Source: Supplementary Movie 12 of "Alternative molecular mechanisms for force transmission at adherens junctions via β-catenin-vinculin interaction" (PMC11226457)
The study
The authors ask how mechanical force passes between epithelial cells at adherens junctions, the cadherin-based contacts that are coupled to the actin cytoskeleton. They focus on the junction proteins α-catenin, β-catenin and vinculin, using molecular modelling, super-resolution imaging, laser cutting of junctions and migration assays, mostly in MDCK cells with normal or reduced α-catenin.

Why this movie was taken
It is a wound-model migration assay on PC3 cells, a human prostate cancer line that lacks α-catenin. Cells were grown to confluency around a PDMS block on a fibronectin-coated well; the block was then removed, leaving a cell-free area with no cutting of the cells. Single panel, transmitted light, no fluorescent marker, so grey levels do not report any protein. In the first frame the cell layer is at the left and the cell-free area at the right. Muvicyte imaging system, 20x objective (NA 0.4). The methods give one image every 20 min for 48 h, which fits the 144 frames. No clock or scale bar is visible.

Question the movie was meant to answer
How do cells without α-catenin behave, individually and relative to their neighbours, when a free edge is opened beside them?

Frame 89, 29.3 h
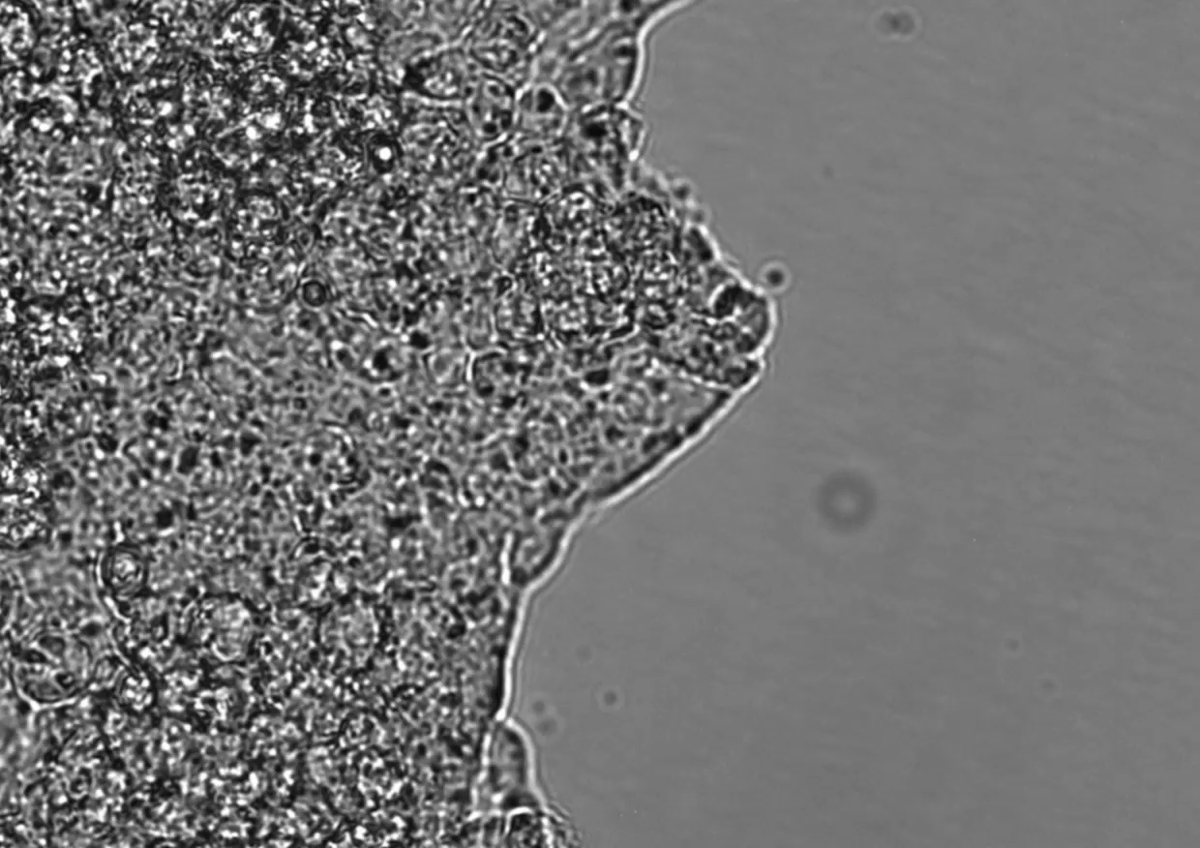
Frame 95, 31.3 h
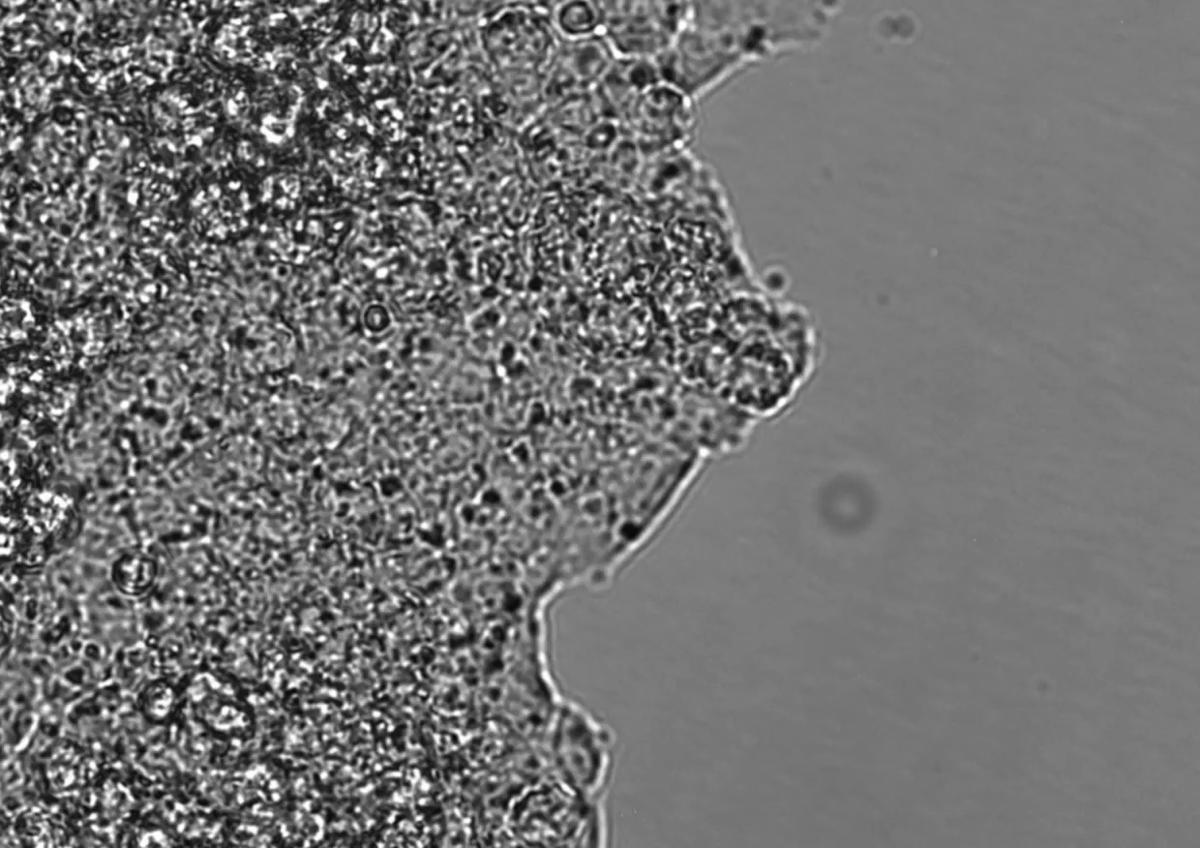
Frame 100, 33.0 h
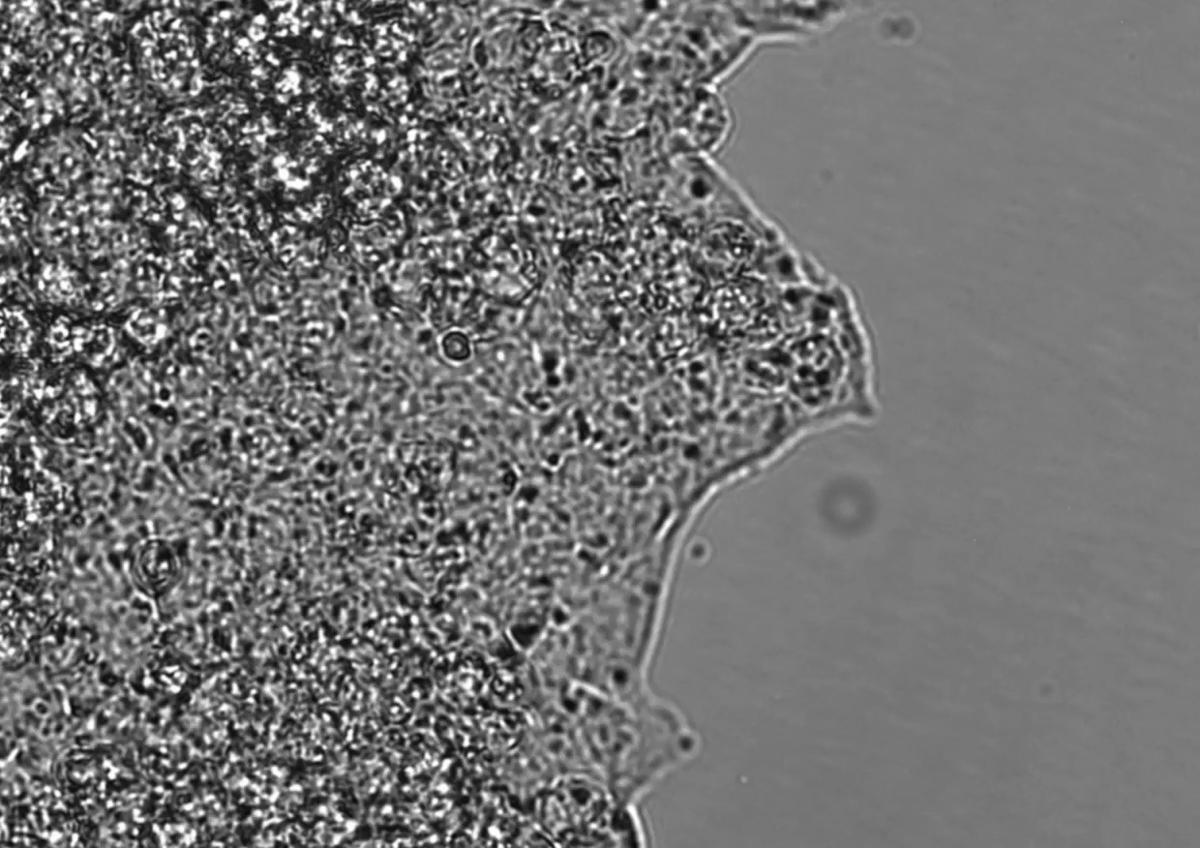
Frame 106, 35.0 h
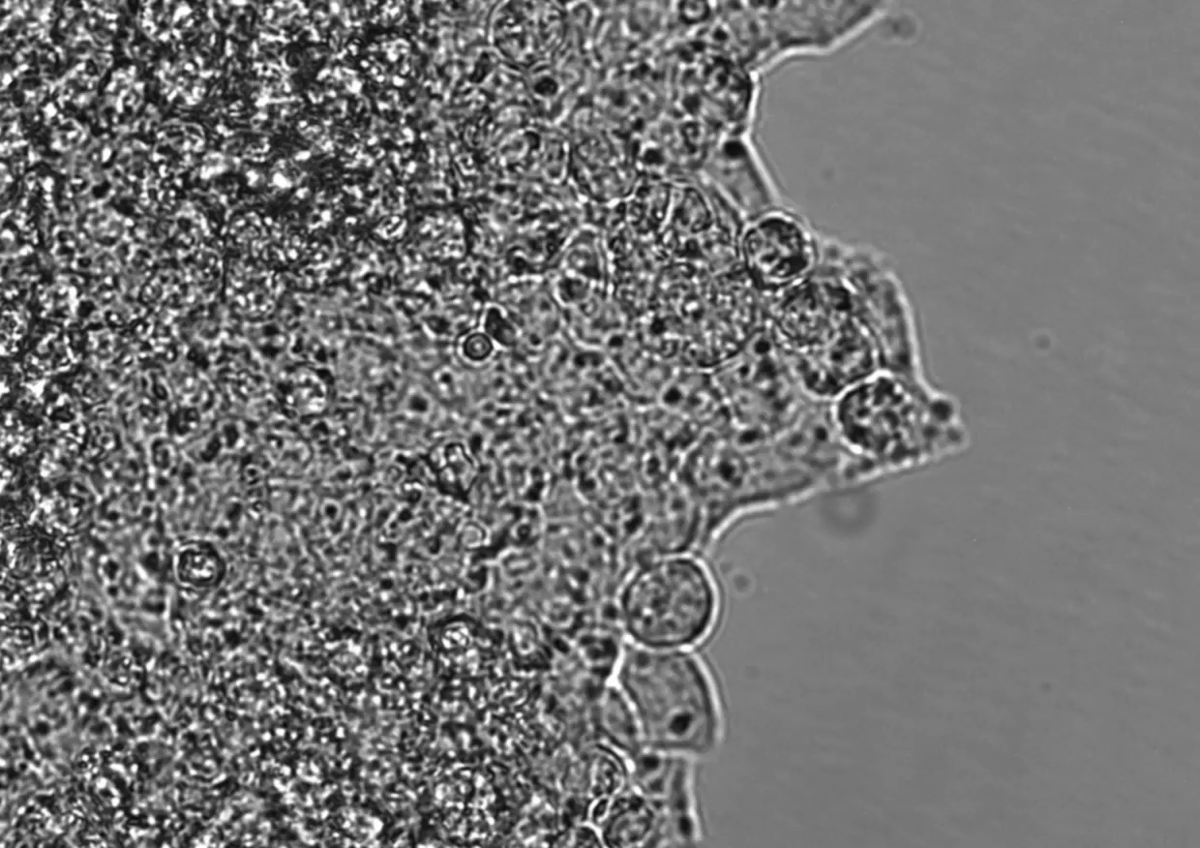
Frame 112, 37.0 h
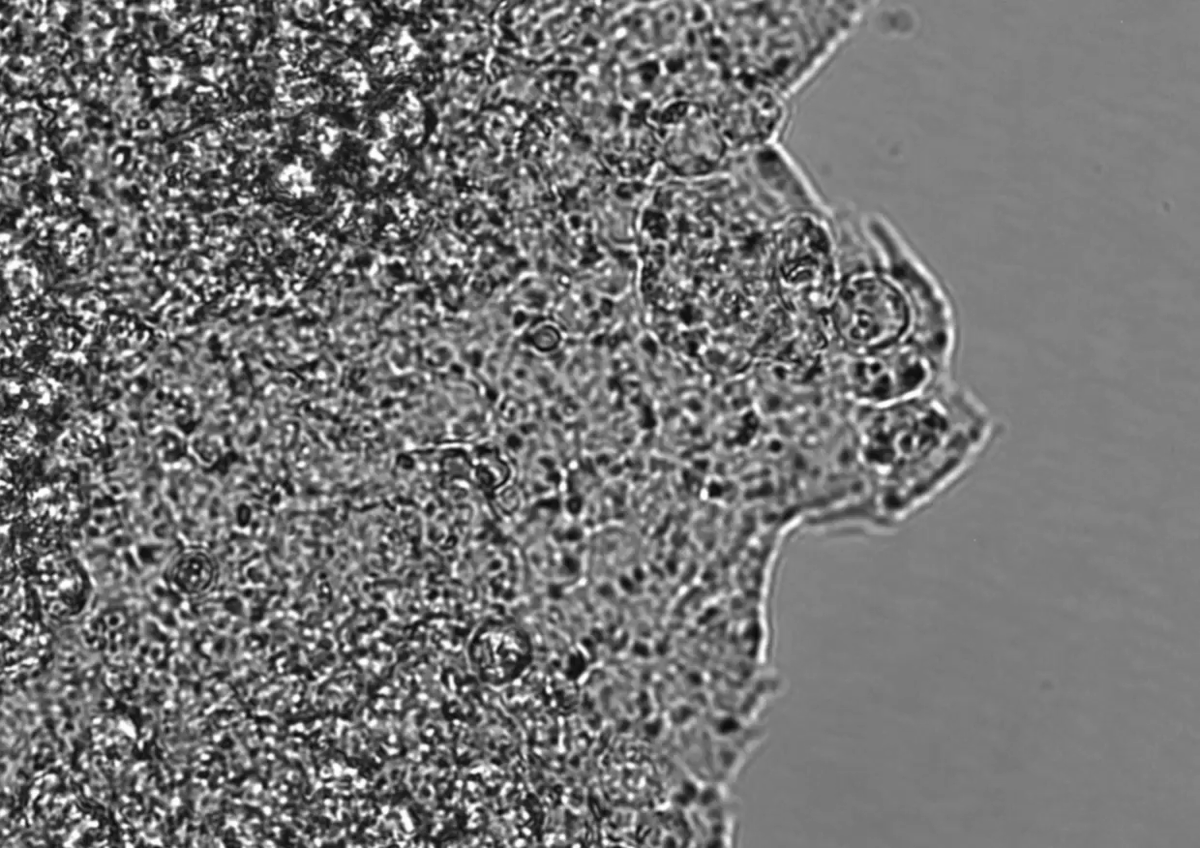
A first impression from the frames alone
A natural tracer suggests the layer behind the bulge moves outward in step with the tip. Seen: what looks like one small ring-shaped body can be picked up in sampled frames from 28.3 to 38.0 h. By eye it gains nearly three rounded-cell diameters outward and slightly under one along the margin. The tip gains about two and a half outward and about one along the margin, so their separation hardly changes. The body also jitters, by about 0.6 diameter around 33 h. Inference: the tissue carrying it advances with the front rather than only the edge cells crawling away. This qualifies my summary, which said the interior could not be followed. Established: in epithelia, α-catenin normally couples neighbours for this kind of joint motion, so co-movement without it would need weak adhesion, crowding or shared crawling. The jitter suggests the body may be loosely held, or sit in one lively cell.

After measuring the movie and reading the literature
Ring keeps pace with edge but outruns tissue
One small ring-shaped body in a sheet of prostate cancer cells kept pace with the sheet's leading tip, but it did so partly by ten sudden hops that the surrounding patch of cells did not share, so it does not show that the sheet moves outward in step with its tip.

The first reader saw a small ring behind the bulge of a migrating PC3 layer keep its distance from the tip, and inferred that the tissue carrying it moved with the front. The observation holds for this one ring; the inference does not.

The ring can be placed in all 39 frames from 83 to 121, though its match is weak in 11 of them, mostly at the end. From frame 86 to 115 it moves 248 px outward, against 218 px for the tip and 249 px for the mean front. The gap to the tip stays near 459 px. Drift is too small to explain this.

A tracer must move with what it marks. Texture within about 90 px of the ring, with the ring masked, moves outward at 3.5-4 px per frame, under half the ring's 9. Ten of the ring's 38 steps are hops of at least 25 px and supply 188 of its 327 px. In 10 of 10 hops the surrounding patch does not peak at the ring's displacement; in 7 it clearly shows its own slow outward motion, in one marginally, and in two it is unreadable. An artificial patch moved with the ring was recovered in 10 of 10. A second, larger ring fell behind its own edge by nearly 300 px.

Two results limit this. Between hops, the ring averages 5 px per frame, close to the patch. And the wide test could not see a single carrying cell (0 of 20 controls found), while a closer test was inconclusive. So I can say that the ring does not report the multicellular layer, but not whether it is loose debris or sits in one cell passing its neighbours. Dark processes beside it keep the second open.

The layer itself does drift outward: modal displacement falls from 6 px per frame near the edge to 3 px beyond 440 px, with the front at 8.8. Interiors are also slower than fronts in 3 of 3 MDCK movies, one of them wild type, so this is not a mark of missing alpha-catenin. The measure gives the commonest displacement and may understate the mean.

The paper states in words that PC3 migrates collectively and calls the link to beta-catenin and vinculin suggestive. Fig. 4 has no PC3 panel and Supplementary Fig. 4 gives only protein levels. The peer review plots PC3 scattering, reduced by alpha-catenin knock-in. PC3 cells passing each other on 2D surfaces is published. What remains is one hopping ring, cause untested: low interest.

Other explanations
1. Co-moving layer with the ring as faithful tracer (about 5%). For: net displacement matches tip and mean front. Against: 10 of 10 hops unshared by the patch, control recovered 10 of 10; second ring falls behind its edge.
2. Ring in or on one lively cell outrunning its neighbours (about 40%, a version of the best explanation). For: dark patches or processes beside the ring in frames such as 101, 105-107 and 110. Against: no cell outline follows it reliably. The pixel test lacks the power to decide.
3. Different rings joined by eye (about 5%). For: 11 of 39 frames score below 0.5, most after frame 114, and one step is 69 px. Against: the two largest outward hops have good scores on both sides (0.71 then 0.75 at 108->109; 0.62 then 0.74 at 99->100). This would also remove the tracer.
4. Stage drift or focus artefact: rejected for the net motion.

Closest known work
Nearest: PMC3554680, Cui and Yamada 2013 (passages opened): PC3 lacks alpha-catenin; on 2D Matrigel-coated coverslips cells pass each other without stable contacts; in 3D they migrate as clusters through N-cadherin; alpha-catenin tightens contacts. Same cell line, and slippage between cells is already described; differs in having no confluent layer with a free edge.
PMC11226457 (source, opened): qualitative collective migration and, in the peer review, residual scattering; no interior measurement.
PMC5990758 (passages opened): cites as prior work that velocity falls with distance from the front, though its own MDCK data depend on density rather than explicitly on distance. Same kind of gradient, other cells.
PMC6110746 (passages opened): followers help select leaders; no such tracer.
PMC4831833 (search result only): edge speeds of MCF7 and MDCK layers.
Left as new: only the hopping of one ring in one movie. Searches for bodies moving over epithelia found nothing comparable.

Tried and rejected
- Single-pair PIV: near noise (peak ratio 1.10-1.29 against about 1.09-1.10 in 25-frame-apart pairs); exact on a synthetic shift. Replaced by ensemble averaging: 0.074-0.104 against null 0.014-0.025 at lag 1; at lag 3 the two bins nearest the edge are not above null, and the 880-990 px bin (n = 5) is not above null at any lag.
- Close-window hop test for a carrying cell: no clear real peak in any of 10 hops, control recovered in 5-8 of 10; inconclusive.
- Wide-window hop test for a single carrying cell: control missed 20 of 20, so it speaks only about the multicellular patch.
- Fixed-window ensemble correlation of the ring itself: no usable peak at lags 2 and 4, so not a positive control.
- Per-step texture vectors: many fail, so the step correlation is weak evidence.
- Texture kymograph: too blurred for a speed.
- Following the ring before frame 83 or after 121: failed.
- Clump near (450,475): drifts outward slowly but changes shape; not used.

